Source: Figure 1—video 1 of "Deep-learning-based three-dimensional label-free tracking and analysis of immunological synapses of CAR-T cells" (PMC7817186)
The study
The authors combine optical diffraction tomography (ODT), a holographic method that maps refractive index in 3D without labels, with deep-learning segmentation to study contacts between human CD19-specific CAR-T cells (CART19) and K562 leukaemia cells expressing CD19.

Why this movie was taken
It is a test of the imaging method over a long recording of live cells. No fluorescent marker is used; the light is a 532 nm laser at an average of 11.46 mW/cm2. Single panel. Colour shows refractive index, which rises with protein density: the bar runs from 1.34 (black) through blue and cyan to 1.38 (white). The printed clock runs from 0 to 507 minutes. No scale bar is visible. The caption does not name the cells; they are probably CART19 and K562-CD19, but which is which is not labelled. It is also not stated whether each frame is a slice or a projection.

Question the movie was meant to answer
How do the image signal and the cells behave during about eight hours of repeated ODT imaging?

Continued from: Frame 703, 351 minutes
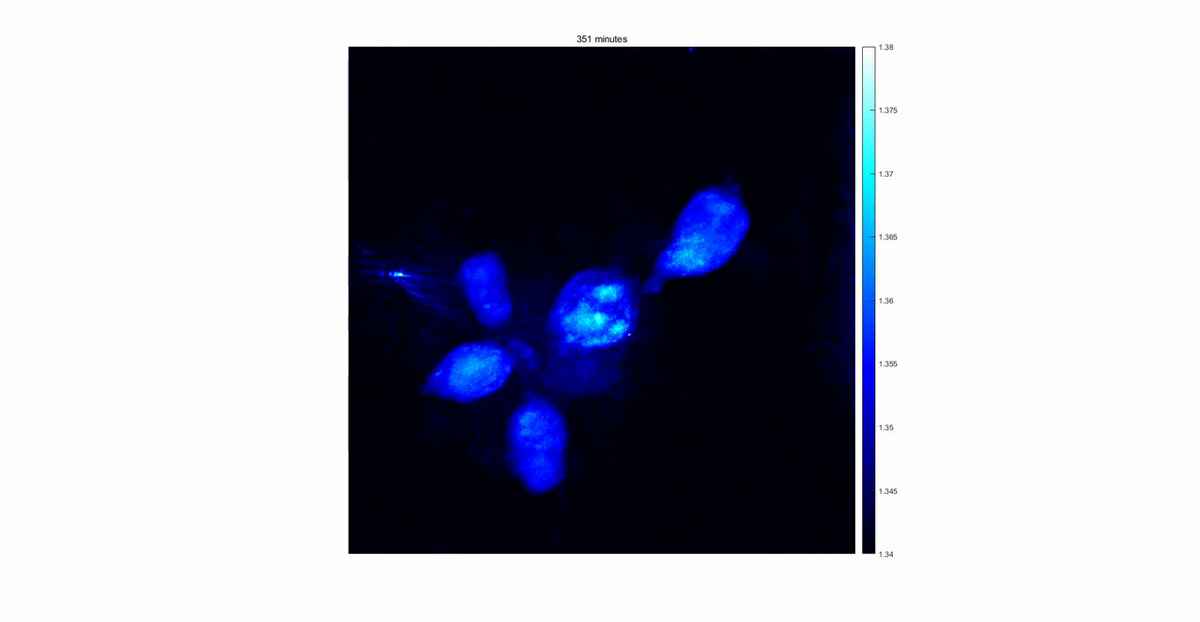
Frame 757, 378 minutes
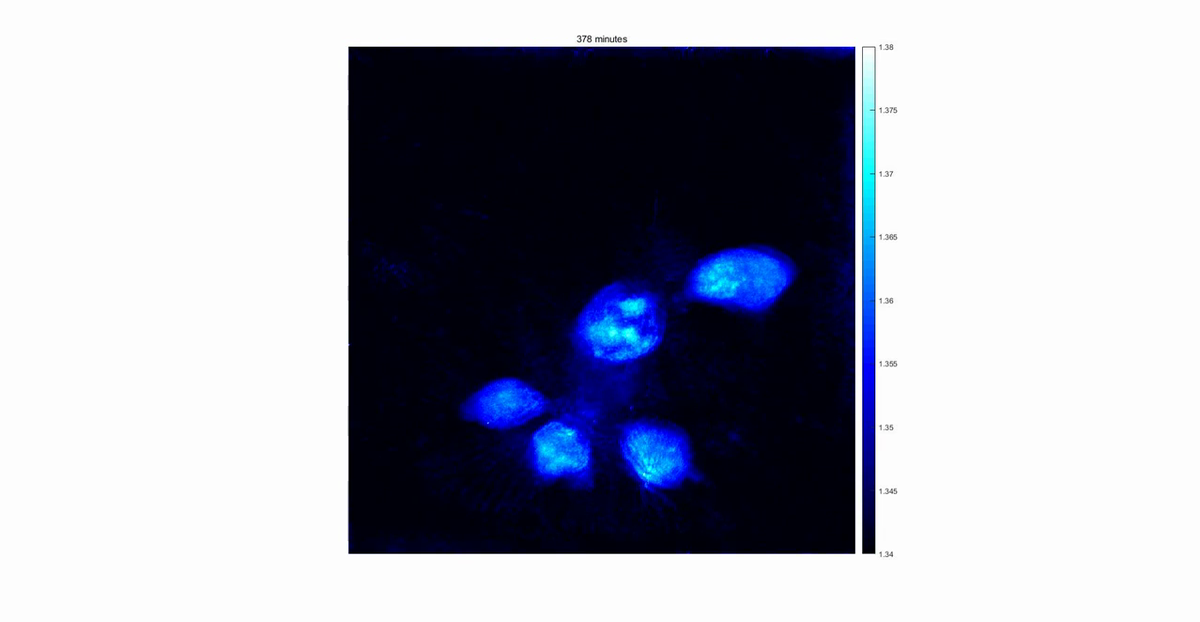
The motile cells stay leashed to the ballooned cell while their free ends keep probing, so they change shape repeatedly without getting away. By 354 to 360 minutes, thin, beaded tails again lead from the three clustered cells to a small hub beside the balloon, so the retraction I inferred at 351 was at most partial. The fourth cell pushes pointed lobes from its outer side at 354, rounds by 363, spreads into several points at 372 and lengthens by 378, with its inner end always toward the ballooned cell. Actin-driven protrusion alternating with cortical contraction against a sticky tail would do this.

Two clustered cells press together at 360, and one body looks two-lobed at 363, but only three cells remain by 369. Brief folding or overlap is likelier than division. The group swings to and fro, and the dense body turns with it up to 363; from 366 the dense body stays almost still while the cluster still swings, so the link between them is flexible. The ballooned cell keeps its masses and bleb, with no visible lysis. The cells' index wavers slightly from scan to scan, lowest at 354 and higher at 363 and 378, so these dips are measurement variation rather than protein loss.

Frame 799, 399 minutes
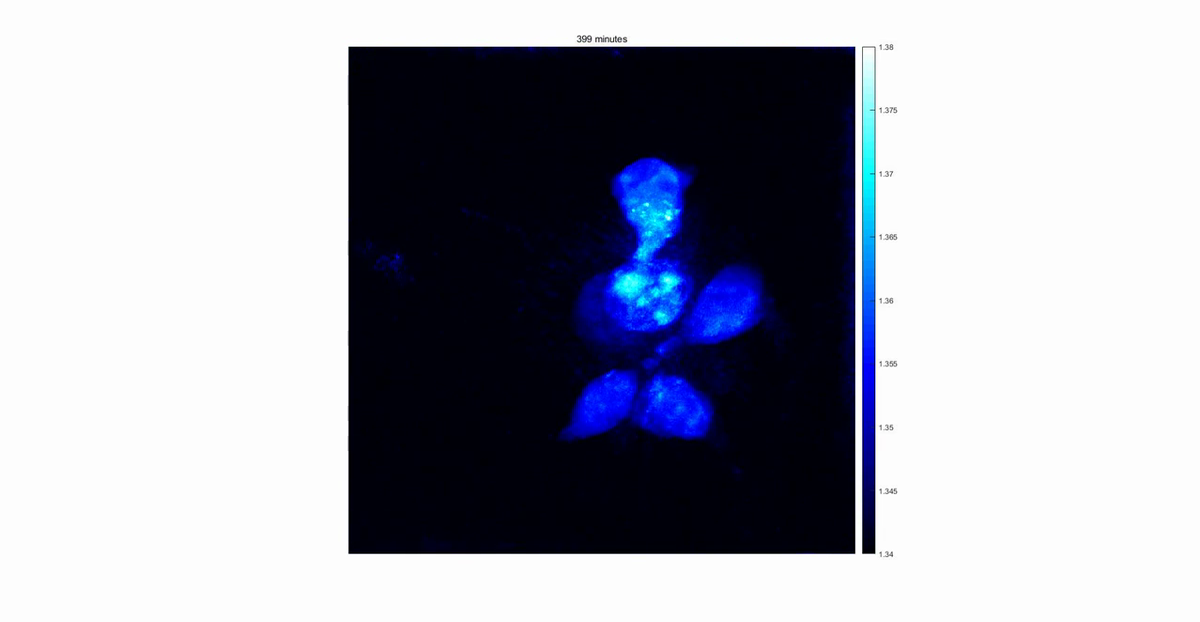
The fourth motile cell reels itself back onto the ballooned cell, then partly pulls away again. It spreads a broad outer front at 384 minutes, pinches into two lobes at 387 and rounds up by 390, so that waist was contraction, not division. By 396 it lies against the ballooned cell; at 399 it stretches outward again on a thick, granular neck. Dense granules gathered there would suit organelles in a sticky uropod, or lytic granules turned toward a target; unlabelled dry mass cannot decide.

The other three stay tethered to a beaded hub, probably of shared tails. Between 390 and 396 they swing one way around the ballooned cell, then apparently back by 399, though look-alike cells make exact identities uncertain. The balloon swings with the hub at first but stays behind at 399, so my placing of their anchor beside the balloon now looks doubtful; the hub may be a separate tangle. The ballooned cell's masses shift, but no lysis is visible after more than six and a half hours.

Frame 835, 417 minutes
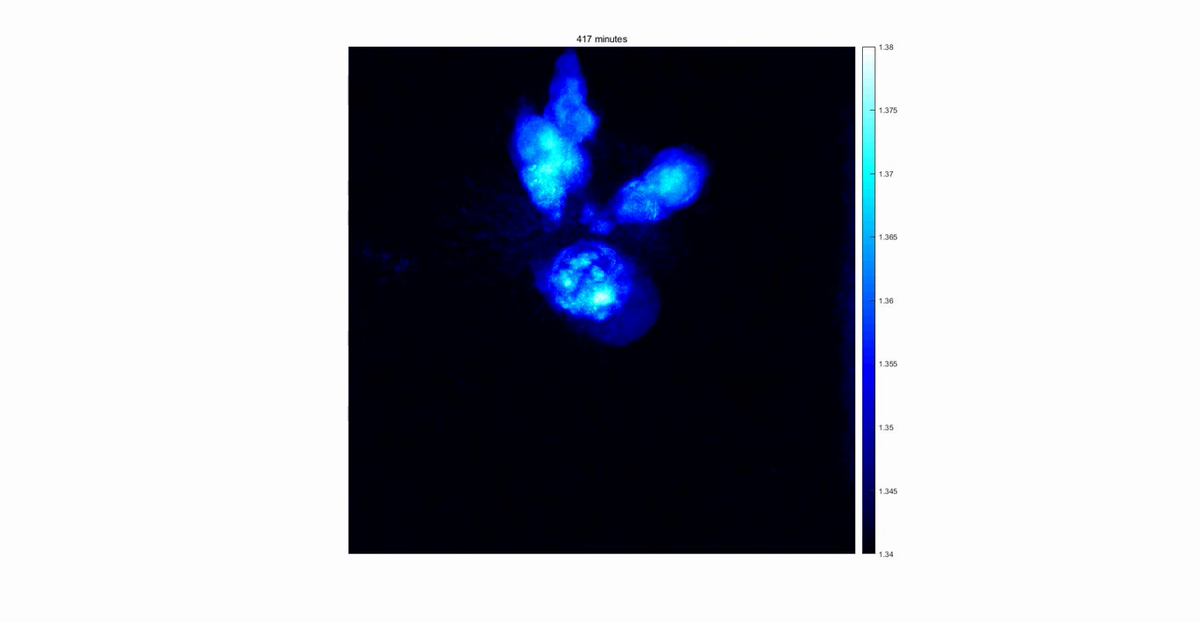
The ballooned cell and its tethered neighbours turn as a unit again while the fourth cell apparently lets go. That cell rounds at 402 minutes, then lengthens with granules packed in its tail; by 414 a gap separates it from the ballooned cell, with only a faint bead between. A crawling front stretching a sticky uropod until it lets go fits. The side body beside it at 402, gone by 405, was a brief lobe or a passing cell.

Between 411 and 417 the beaded hub, dense masses and balloon swing the same way by roughly a quarter turn or more, so my suggestion at 399 that the hub is a separate tangle looks less likely. Uneven pulling by the crawlers could spin the rosette. Three motile bodies remain distinguishable at 417. The broadest, packed with granules, stands where the fourth cell was at 414, so that cell is probably still there and the rest of the group has turned toward it, with two cells overlapping. Overlap would also explain the higher signal. The masses and bleb persist, without visible lysis.

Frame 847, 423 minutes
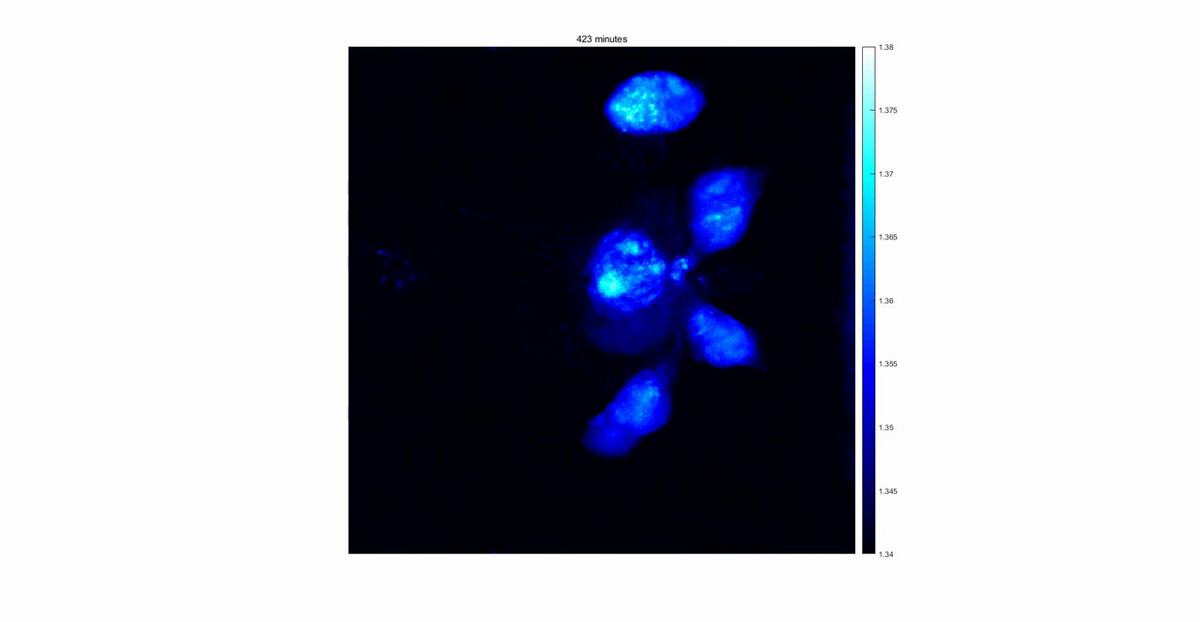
One motile cell stands free of the tangle while the others stay leashed to it, and the rosette swings back. At 420 minutes the free cell has a granule-packed knob joined by a narrow waist to its front. By 423 it is a smooth oval with granules gathered in one half and no visible strand to the hub. Actomyosin contraction pulling a released uropod into the body fits. It is probably the fourth cell, though a newcomer is possible.

Between 417 and 420 the hub, balloon and dense masses turn together in the opposite direction to the previous swing, the masses by about 80 degrees, largely undoing it. This again favours a linked group, and a reversal within minutes suits shifting pulls on elastic tails better than steady flow. The broad body beside the balloon then resolves into two cells by 423, giving three around the hub. Overlapping cells separating explains this better than division in three minutes, and fits the overlap suspected at 417. The hub now abuts the ballooned cell, but its masses and bleb persist without visible lysis.

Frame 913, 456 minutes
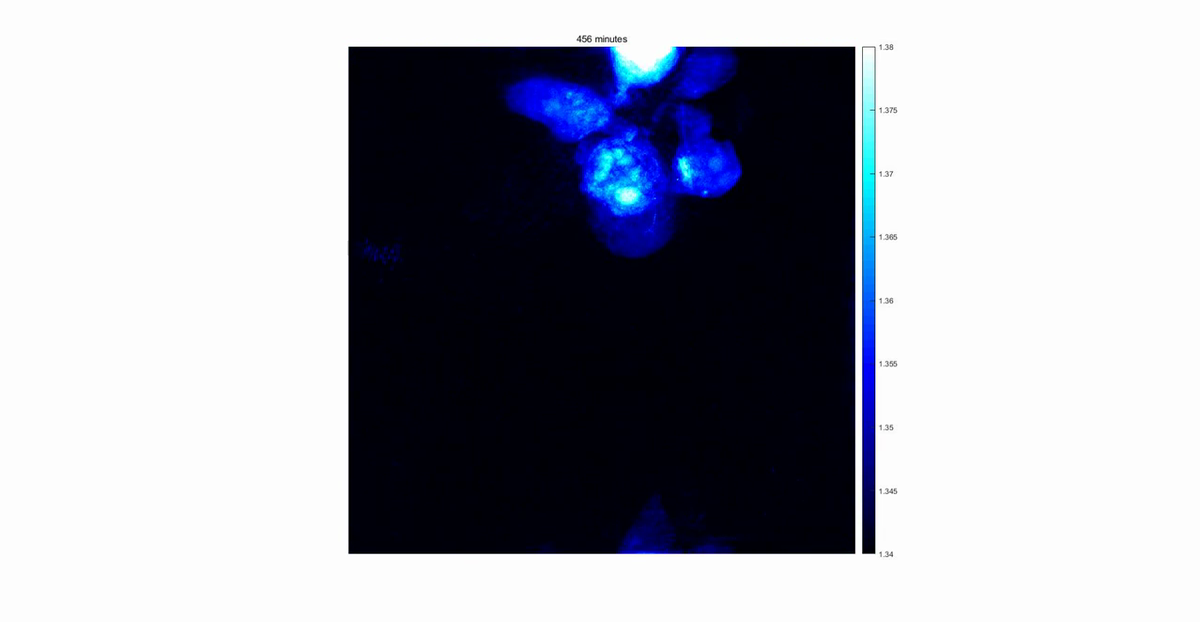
The motile cells separate from the ballooned cell and then gather around it again, so letting go is reversible. The cell next to the balloon loses its visible strand by 426 minutes and stands more than a cell length away at 438 and 444, yet by 450 a cell, probably the same one, lies against the balloon. The free cell pinches into two lobes at 432, rounds by 438 and apparently overlaps a tethered cell at 450. Re-engagement by crawling fits, but an unresolved thin tether could also reel cells back, so my reading of complete uropod release at 414–423 is less secure.

Two cells stay leashed by beaded tails that lengthen into a V at 444. At 456 one cell holds dense material facing the ballooned cell, perhaps polarised granules, though overlap remains possible. The group is displaced again, but masses and bleb persist without visible lysis. The saturated edge-cut cell and faint opposite-edge shapes may be reconstruction wrap-around, not dense protein or newcomers.

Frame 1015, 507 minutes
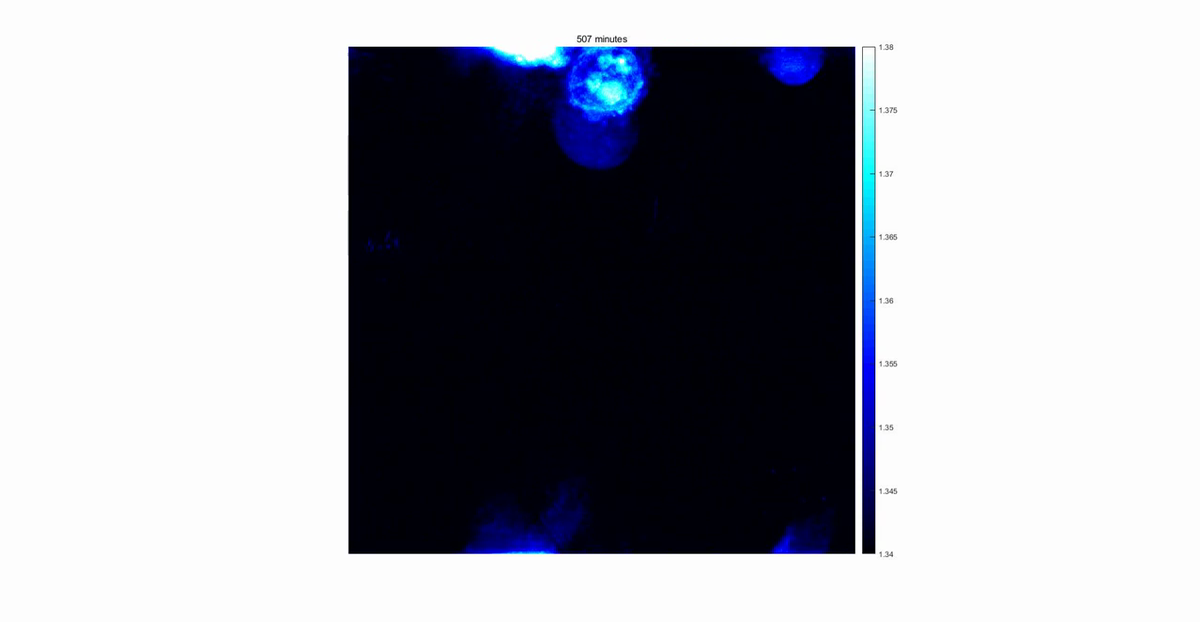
The motile cells are still remodelling after more than eight hours, while the ballooned cell stays swollen without visibly lysing. By 462 minutes one neighbour flanks it with only a narrow gap; by 471 that cell has a broad outer body and a granular taper reaching inward, as expected of a sticky uropod or a renewed contact. The group is displaced to the upper edge by 480, so most contacts are then cut off. At 498 a lobed cell stands well away from the ballooned cell and by 507 it is rounded and edge-cut: a detached neighbour or a newcomer.

From 480 the ballooned cell shows a sharper rim around coarse, dense masses. Condensation in a dying cell is possible, but a focus change or neighbours no longer overlapping it fits as well. Opposite-edge shapes match the edge-cut cells, and one vanishes while its partner is fully inside, supporting wrap-around.

Continued motility argues against gross photodamage, but without an unexposed control, milder harm cannot be excluded.

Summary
CAR-T cells are expected to crawl, grip CD19-bearing targets and kill them. The motile cells here are probably CART19. The ballooned cell is injured or dead from the start, but its kind is uncertain: its dense body is only about 1.2 times the area of a motile cell, whereas K562-CD19 cells in this study cover nearly three times a T cell. At 0 minutes it already had dense inner masses and a dilute, bleb-like balloon. Alone, it barely moved (0–48 and 219–258 minutes). From 51 a motile cell contacted it and hauled it by a tapering tail over the upper edge, and the patch was empty by 72. A small body crossed at 135–171. Three motile cells were with it at 207, returned from 249, and led it over the edge at 276–282; four surrounded it from 297. From 327 they pulled outward on thin, beaded tails, probably uropods stretched by crawling fronts and shortened by actomyosin, while the group turned half a circle (345–348) and later swung one way and back (411–420). Some tethers thinned or disappeared at 414–438, and a cell lay against the balloon again by 450. The group reached the upper edge by 480. At 507 minutes the ballooned cell kept its masses and bleb, with no visible lysis.

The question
Partly answered. The medium stays at about 1.340 and the ballooned cell's dense body reads 1.359–1.364 at sampled times from 0 to 507 minutes without a trend, so the signal does not fade. It is not uniform, however: strong bands cross both edges at 246, 270, 300, 327, 333–339 and 348, cells waver by one or two thousandths between scans, and edge-cut cells saturate and wrap to the opposite edge. Motile cells still protrude, contract and re-contact late (399, 450–471), which argues against gross photodamage. The ballooned cell was abnormal before long exposure. Sudden returns to mid-field (207, 297) suggest re-centring and prevent continuous tracking, and with no unexposed control or viability marker, subtler harm and killing cannot be judged.

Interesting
1. Motile cells haul a passive neighbour by their tails, and later stay leashed by granular tails that converge on a hub beside it (57–63, 339, 399). Sticky uropods could limit T cells' release; inhibiting ROCK leaves T cells with long, stuck tails in other work (PMC2808253). I am fairly sure of the tethering, unsure of its molecules. Label membranes, actin and LFA-1, then block LFA-1 or myosin II.

2. The ballooned cell keeps its dilute bleb for hours without visible lysis. It may be a dying cell whose membrane still holds, or already dead, and a collapsed K562 cell or a damaged T cell; a second, dilute cell is less likely. I am confident that it persists, not why. Add annexin V, propidium iodide and a caspase reporter, with cell-specific labels.

3. Dense granules gather in the neck or tail facing the ballooned cell (399, 471). They could be lytic granules polarised toward a target or organelles swept into a uropod, as lysosomes are in migrating dendritic cells (PMC8184920). Confidence is low, because overlap also raises the signal. Image LysoTracker or granzyme B with a centrosome marker, and compare CD19-negative K562 cells.

